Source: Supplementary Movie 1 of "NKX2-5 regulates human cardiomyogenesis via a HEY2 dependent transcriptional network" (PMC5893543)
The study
The authors genetically modify human embryonic stem cells (HES3 line), differentiate them into heart muscle cells in culture, and test what the transcription factor NKX2-5 does in human heart cell development and function.

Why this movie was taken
It is part of the functional comparison of monolayer cultures at day 14 of cardiac differentiation. There are two scenes, one after the other, each a representative field: first NKX2-5 eGFP/w cells (one NKX2-5 copy replaced by eGFP, one intact; the control), then NKX2-5 -/- cells (both copies replaced by eGFP, so no NKX2-5 protein). Green is eGFP made from the NKX2-5 locus and marks cardiac cells in both genotypes. The file opens with a transmitted-light view and ends with a green fluorescence view; the supplement does not say how these views are divided between the scenes, so the genotype of a given view is unsure unless labelled. Frame interval, playback speed and scale are not stated; many frames are repeats.

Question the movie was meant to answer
How do the cell sheets move over time, how is any movement coordinated across the field, and does this differ between the two genotypes?

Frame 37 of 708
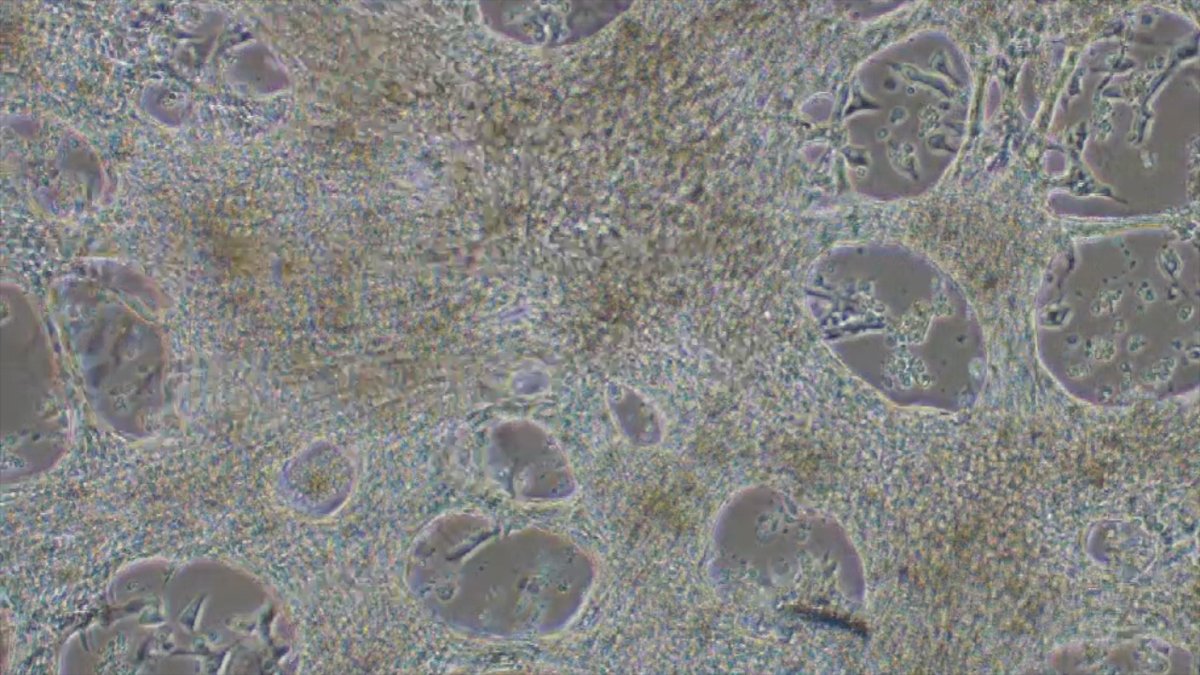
These human stem cell-derived cultures have, by day 14, formed a continuous sheet in which cardiomyocytes normally work as one electrically coupled tissue. In such cells, a spontaneous action potential opens calcium channels, calcium release from the sarcoplasmic reticulum activates sarcomeres, and the cell shortens. Gap junctions pass the depolarisation to neighbours, while adherens junctions and desmosomes carry the force, so a beat can sweep across the sheet. NKX2-5 helps switch on the cardiac gene programme, including genes for conduction and contraction. The experiment asks whether sheets without it still beat, and whether their beats stay coordinated.

The opening title names this field as the NKX2-5 eGFP/w control, so it sets the reference. The sheet is dense and confluent between rounded, cell-poor gaps. Its darker patches are probably thicker, multilayered regions. The smooth, curved gap margins and the narrow cell bridges between neighbouring gaps suggest a cohesive tissue under tension, having pulled back from the substrate or never covered it. Scattered rounded and elongated cells remain inside the gaps; their identity is unknown without the eGFP signal. A single frame cannot show beating; displacement of the gap edges and bridges will be the clearest readout of contraction.

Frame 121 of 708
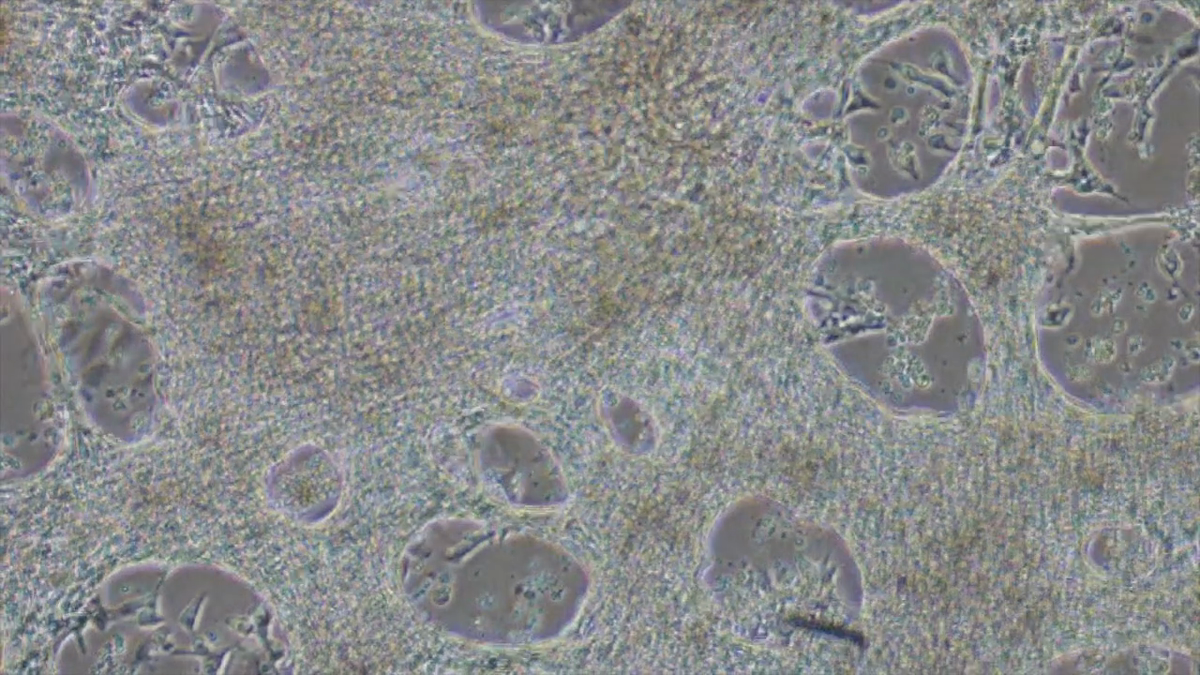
The sheet is beating. The tissue edges beside the left-hand gaps are drawn toward the centre of the field and slide back four times, about 22 frames apart, while small cells lying inside those gaps hardly move. That mismatch rules out stage drift: the cohesive sheet is shortening over a fixed substrate. The dense central patches darken most when the edges are pulled inward, as expected if contracting cells bunch and thicken.

The whole field joins each beat: nearly all the tissue shortens together and nearly all of it then recoils, so the cells are probably activated in one coordinated beat through gap junctions. There is a short, repeated order within it. The right-hand tissue is displaced first, the centre follows and the left comes last, about a third of a beat later. The current frame catches that order: the right has already been pulled upward and the centre is moving, while the left is still almost at rest. Force carried through cell junctions could also drag passive tissue along, so movement alone does not prove that every region contracts. The full return argues for elastic recoil after calcium is cleared.

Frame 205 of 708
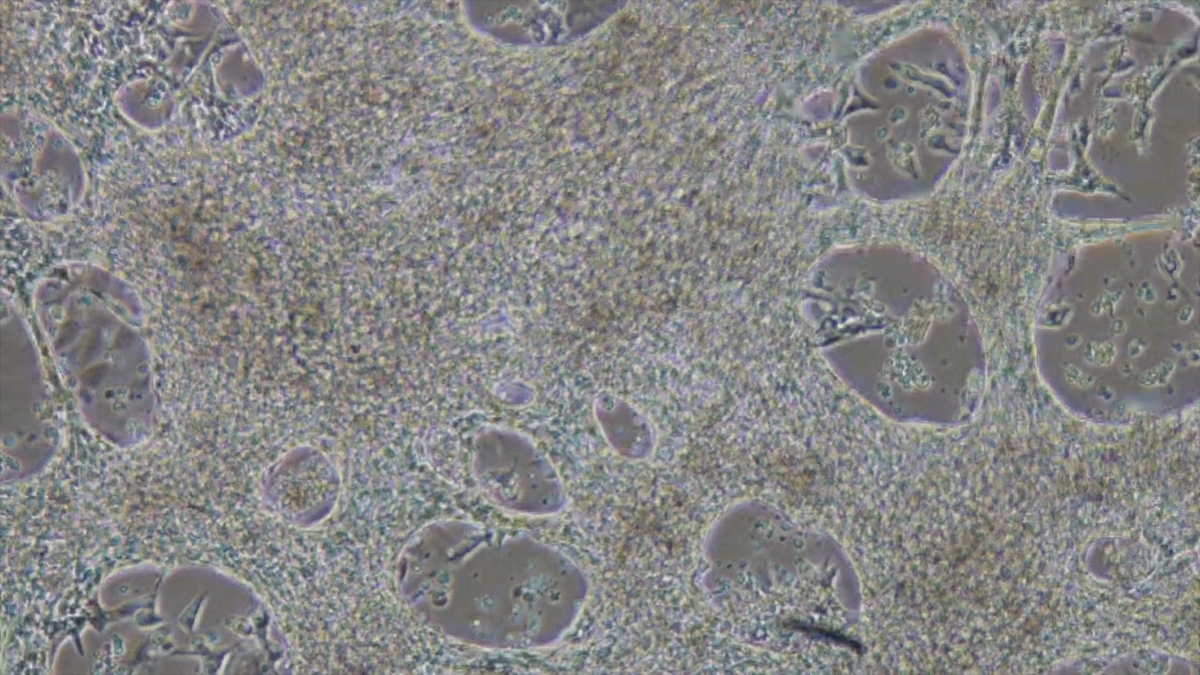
The sheet goes through four more complete contractions at the same spacing, and its two sides keep the same order: the right is displaced first and the left last. As each beat begins, the tissue around the right-hand gaps is pulled upward while the left edges still lie outward. As it ends, the right has already dropped back while the left is still pulled inward. Isolated cells inside those gaps stay put, so the sheet itself is moving.

Activation therefore probably reaches the right and centre before the left, as expected when depolarisation spreads through gap junctions from an early-firing region on or beyond the right. That the right also recovers first fits a travelling beat, in which the early region relaxes early; mechanical pulling could still contribute to the delay. The same sequence in all four beats favours one coupled rhythm over independent patches.

In the current frame the next beat is starting: the right is already displaced and the centre about half way, while the left edges remain at rest.

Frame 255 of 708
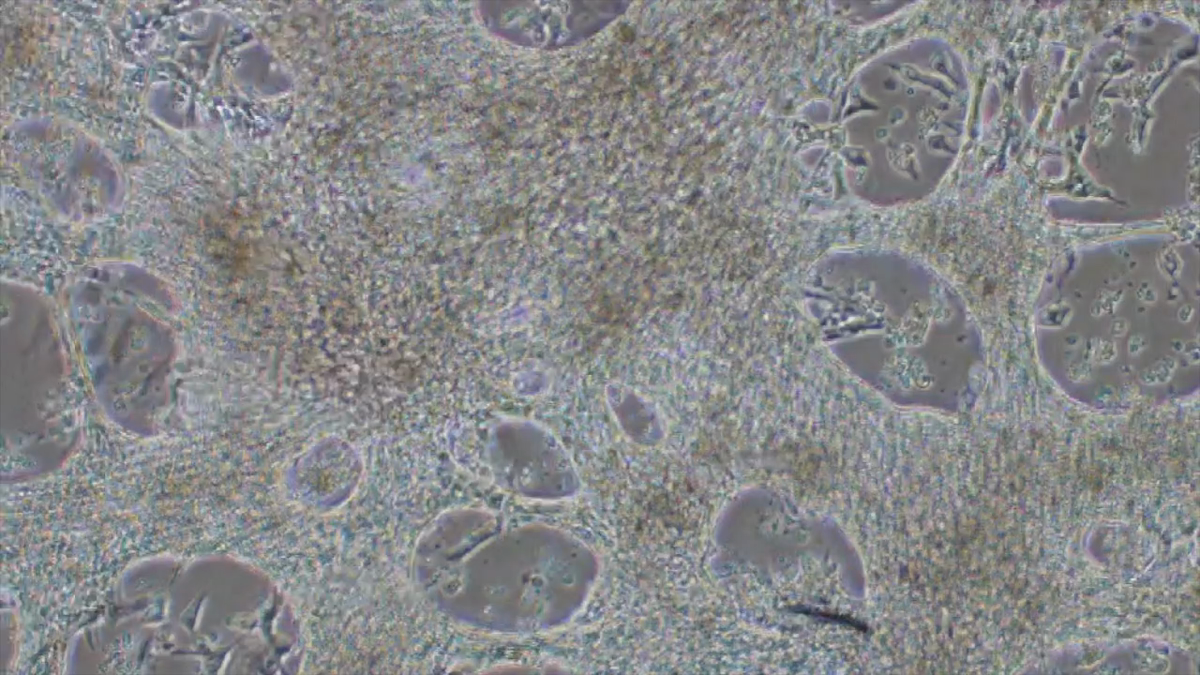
The sheet completes two more contractions with full recovery between them, and the present frame catches a third near peak shortening. Tissue beside the left-hand gaps has been pulled toward the middle of the field, the tissue around the lower gaps has moved inward and upward, and the central patches have darkened again as cells bunch. This convergence suggests that force is summed across many cells through their junctions.

The right side is contracting too: the lower margins of its gaps have risen, shortening the gaps while cells inside stay in place. Left and right shortening overlap, so any conduction delay is shorter than the contraction itself. Intermediate moments show the right already displaced upward while the left is still fully recovered; this is the next beat starting on the right, not a slow recovery there. That fits one rhythm propagating from right to left, although mechanical pulling remains possible.

Beats stay about 22 frames apart and similar in size, so calcium release and clearance evidently recover fully between them. Without a time scale, the spacing cannot be turned into a heart rate.

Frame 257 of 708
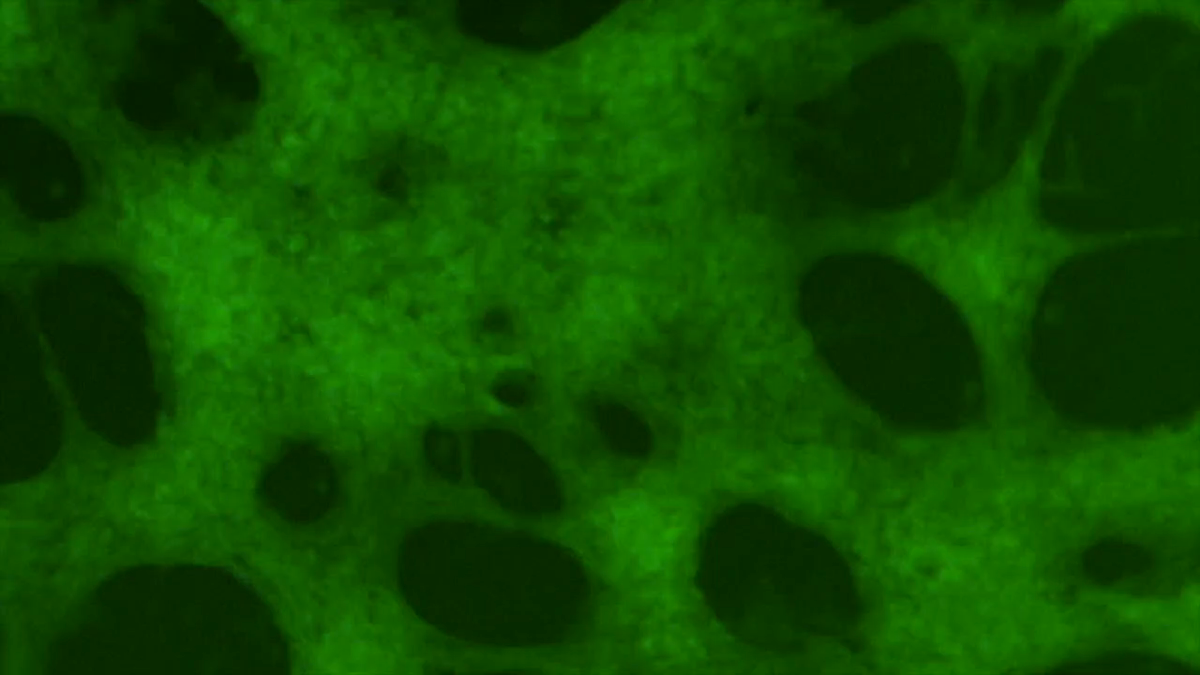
The cells that beat in the earlier view are now identified as cardiac: this is the same field switched to fluorescence, and eGFP from the NKX2-5 locus fills nearly the whole sheet, including several narrow bridges between gaps. This makes it more likely that the tissue contracts actively almost throughout, with few regions merely dragged along, although reporter expression does not itself prove contraction.

Most isolated cells in the gaps give little or no eGFP, so they are probably non-cardiac, which fits their failure to move. Brighter eGFP areas broadly match the darker transmitted-light patches, supporting thicker, multilayered cardiac tissue there.

The sheet lies in a relaxed-like position, with left edges outward and right-hand gaps taller. Because the view was switched, this is not evidence of a relaxation between these frames. Both genotypes express eGFP, so the signal alone does not reveal NKX2-5 status; the opening title identifies this field as the control with one intact copy.

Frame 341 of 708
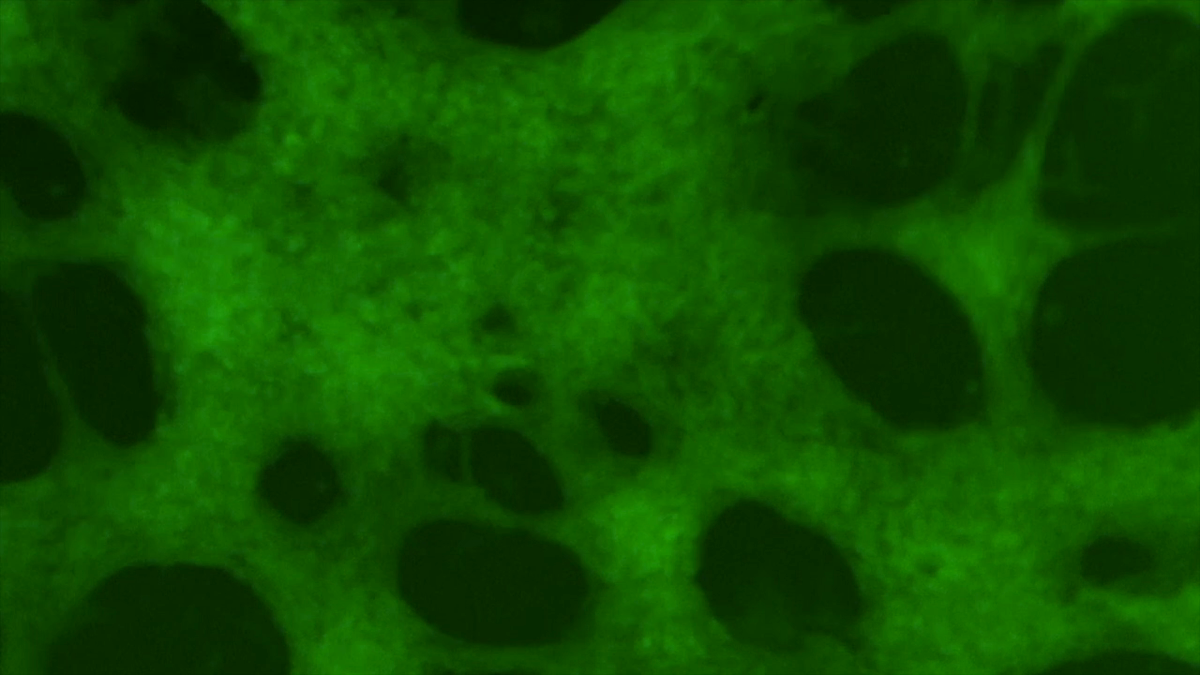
The eGFP-positive sheet beats four more times, again about 22 frames apart, and the right side and centre lead. At the clearest onset, the tissue around the right-hand gaps is fully displaced upward and the centre nearly so while the left edges have hardly moved; in the next image the left is pulled fully toward the middle of the field and the right is already recovering. The left recoils last. This repeats the transmitted-light sequence, strengthening the case for one reproducible activation path, probably spreading through gap junctions from an early-firing region on or beyond the right. Mechanical pulling is still possible without a voltage or calcium signal.

The left-central eGFP patch brightens by a few per cent during contraction and dims on recoil. Protein synthesis could not reverse so quickly, so cells are probably bunching and thickening, packing more eGFP into the light path. The centre tends to brighten slightly before the far left, which supports the same order without relying on the direction of movement.

In the current frame the left is relaxed, while the right has started upward again, the first sign of another beat.

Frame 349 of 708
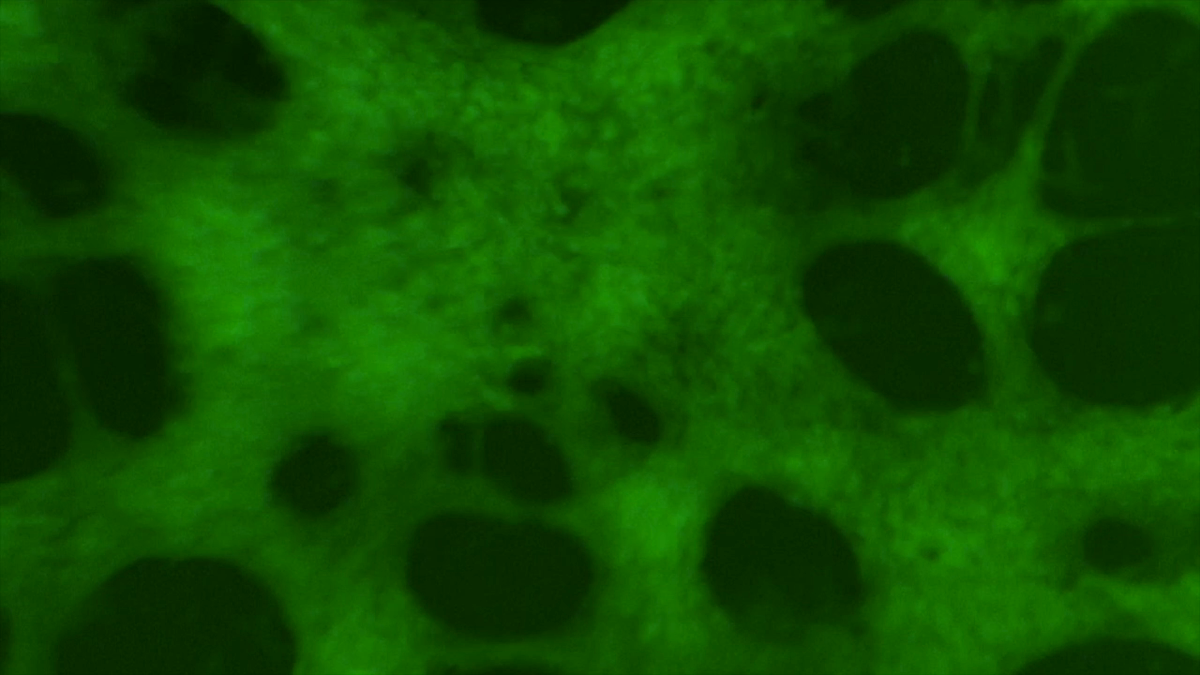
The sheet fires a new beat, and the right and centre again lead it. Over one image step the lower margins of the right-hand gaps rise by essentially their whole stroke and the centre completes its shift, while the far left has covered only about half of its path toward the middle. Cells in the left-central patch smear along the pulling direction, as expected while shortening is still at its fastest there, and the narrow bridge in the left-hand gap is carried along with it. An abrupt onset like this fits rapid calcium release across many coupled cells.

The delay is short compared with the contraction, so both sides are shortened at once even though the left is late. That is what a fast wave through gap junctions would give, although mechanical pulling could also link the two sides.

The stillness just before this beat is a repeated image, so it does not show a real pause: the slight upward displacement on the right was already the beginning of this contraction.

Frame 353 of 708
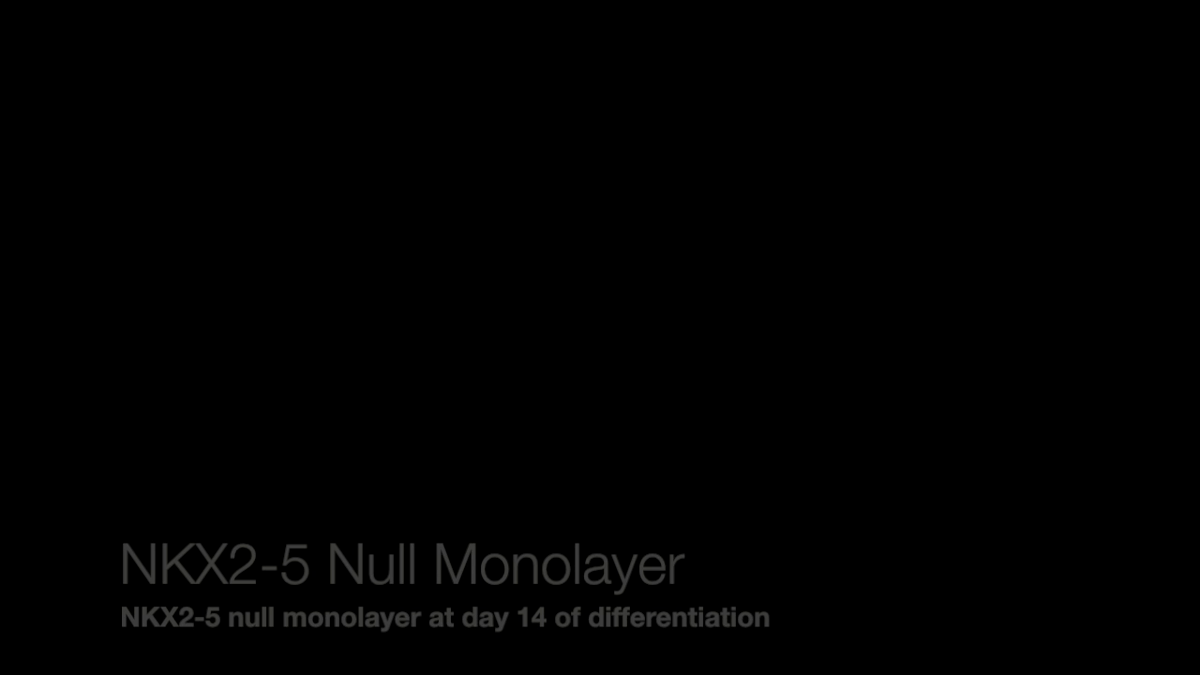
The cardiac sheet followed so far was the NKX2-5 eGFP/w control, as its opening title stated; a title now introduces the NKX2-5 null monolayer. In the control field, one intact NKX2-5 copy is enough for the cells to form a cohesive sheet that contracts repeatedly as a unit, with the right leading, the left following and both sides taking part in every beat. The last beat was cut off while the tissue was still pulled inward, so its relaxation cannot be judged.

The null cells come next. In mouse embryos, loss of Nkx2-5 is lethal because looping of the primary heart tube is abnormal (PMC7096375), so a heart tube does form without it and losing the factor need not abolish contraction. Weaker coupling or altered excitability could instead leave patches beating out of step, while poor sarcomere function could reduce shortening throughout. The key comparison is whether distant regions still share one rhythm. Sheet shape and attachment could also affect movement, and eGFP will mark NKX2-5 locus activity, not NKX2-5 protein.

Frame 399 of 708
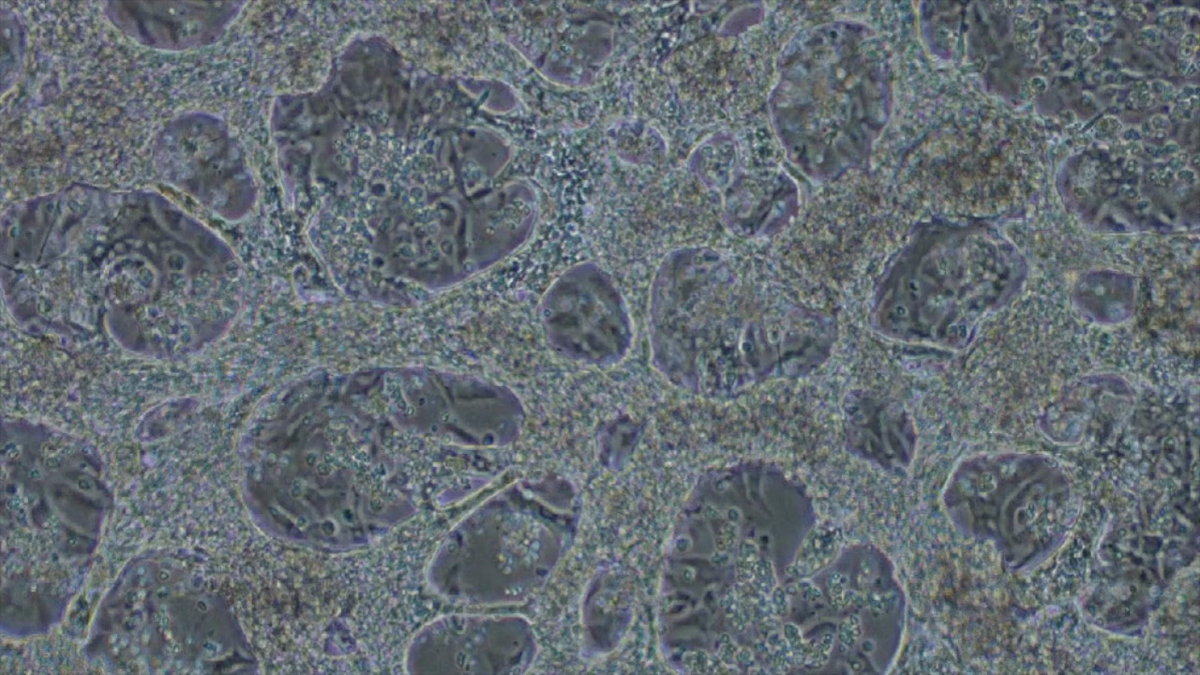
Without NKX2-5, the cells have still built a cohesive, continuous sheet by day 14. Dense tissue runs unbroken around many rounded gaps, and thin cell bridges, some apparently taut, span or separate several of them. Cell-cell adhesion and resting tension therefore do not need NKX2-5, at least to this extent. The darker, coarse patches are probably thicker, multilayered tissue, as in the control. Flattened, elongated cells and many rounded ones occupy the gaps. They may be non-cardiac or dying cells, which eGFP can help sort out.

Physical continuity gives depolarisation and force a possible route across the field, but does not show that gap junctions work. The many gaps force any wave through narrow strands, where conduction could be delayed even with normal coupling, so tissue shape must be separated from genotype when timing is compared. One representative field cannot show that NKX2-5 loss causes this gap pattern. No movement can be judged from this first view; gap edges moving at different times in separate regions would point to lost coordination.

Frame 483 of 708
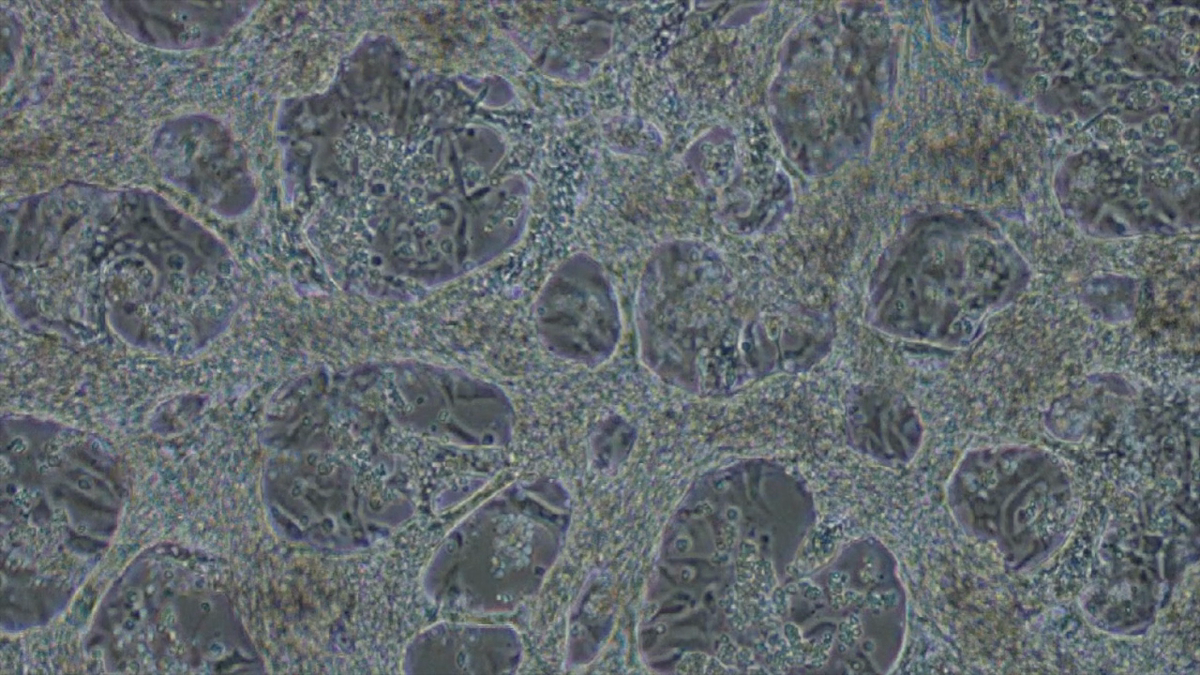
Sheets without NKX2-5 still beat, but different parts of the tissue now contract at different times. Each region shortens and recoils through two cycles and starts a third, while isolated cells in the gaps stay in place. At every moment roughly 40-60% of the tissue is shortened and the rest is not, so the field is never wholly contracted or wholly relaxed. The control, by contrast, swung between almost all and almost none.

The upper-right tissue reaches the end of its stroke about a third of a cycle after the tissue at the centre, and in the second cycle the lag is shorter, about a quarter. In the current frame the left-central region is converging on its gap, with both walls moving inward, while the upper right is streaked by motion that is only starting.

A lag alone could be slow conduction through narrow strands. A lag that changes from beat to beat is harder to explain that way and suggests that regions keep partly separate rhythms, as when local pacemakers are weakly coupled, although two cycles are too few to settle it. Cycles last about 33-39 frames, longer than in the control if both scenes play at the same speed.

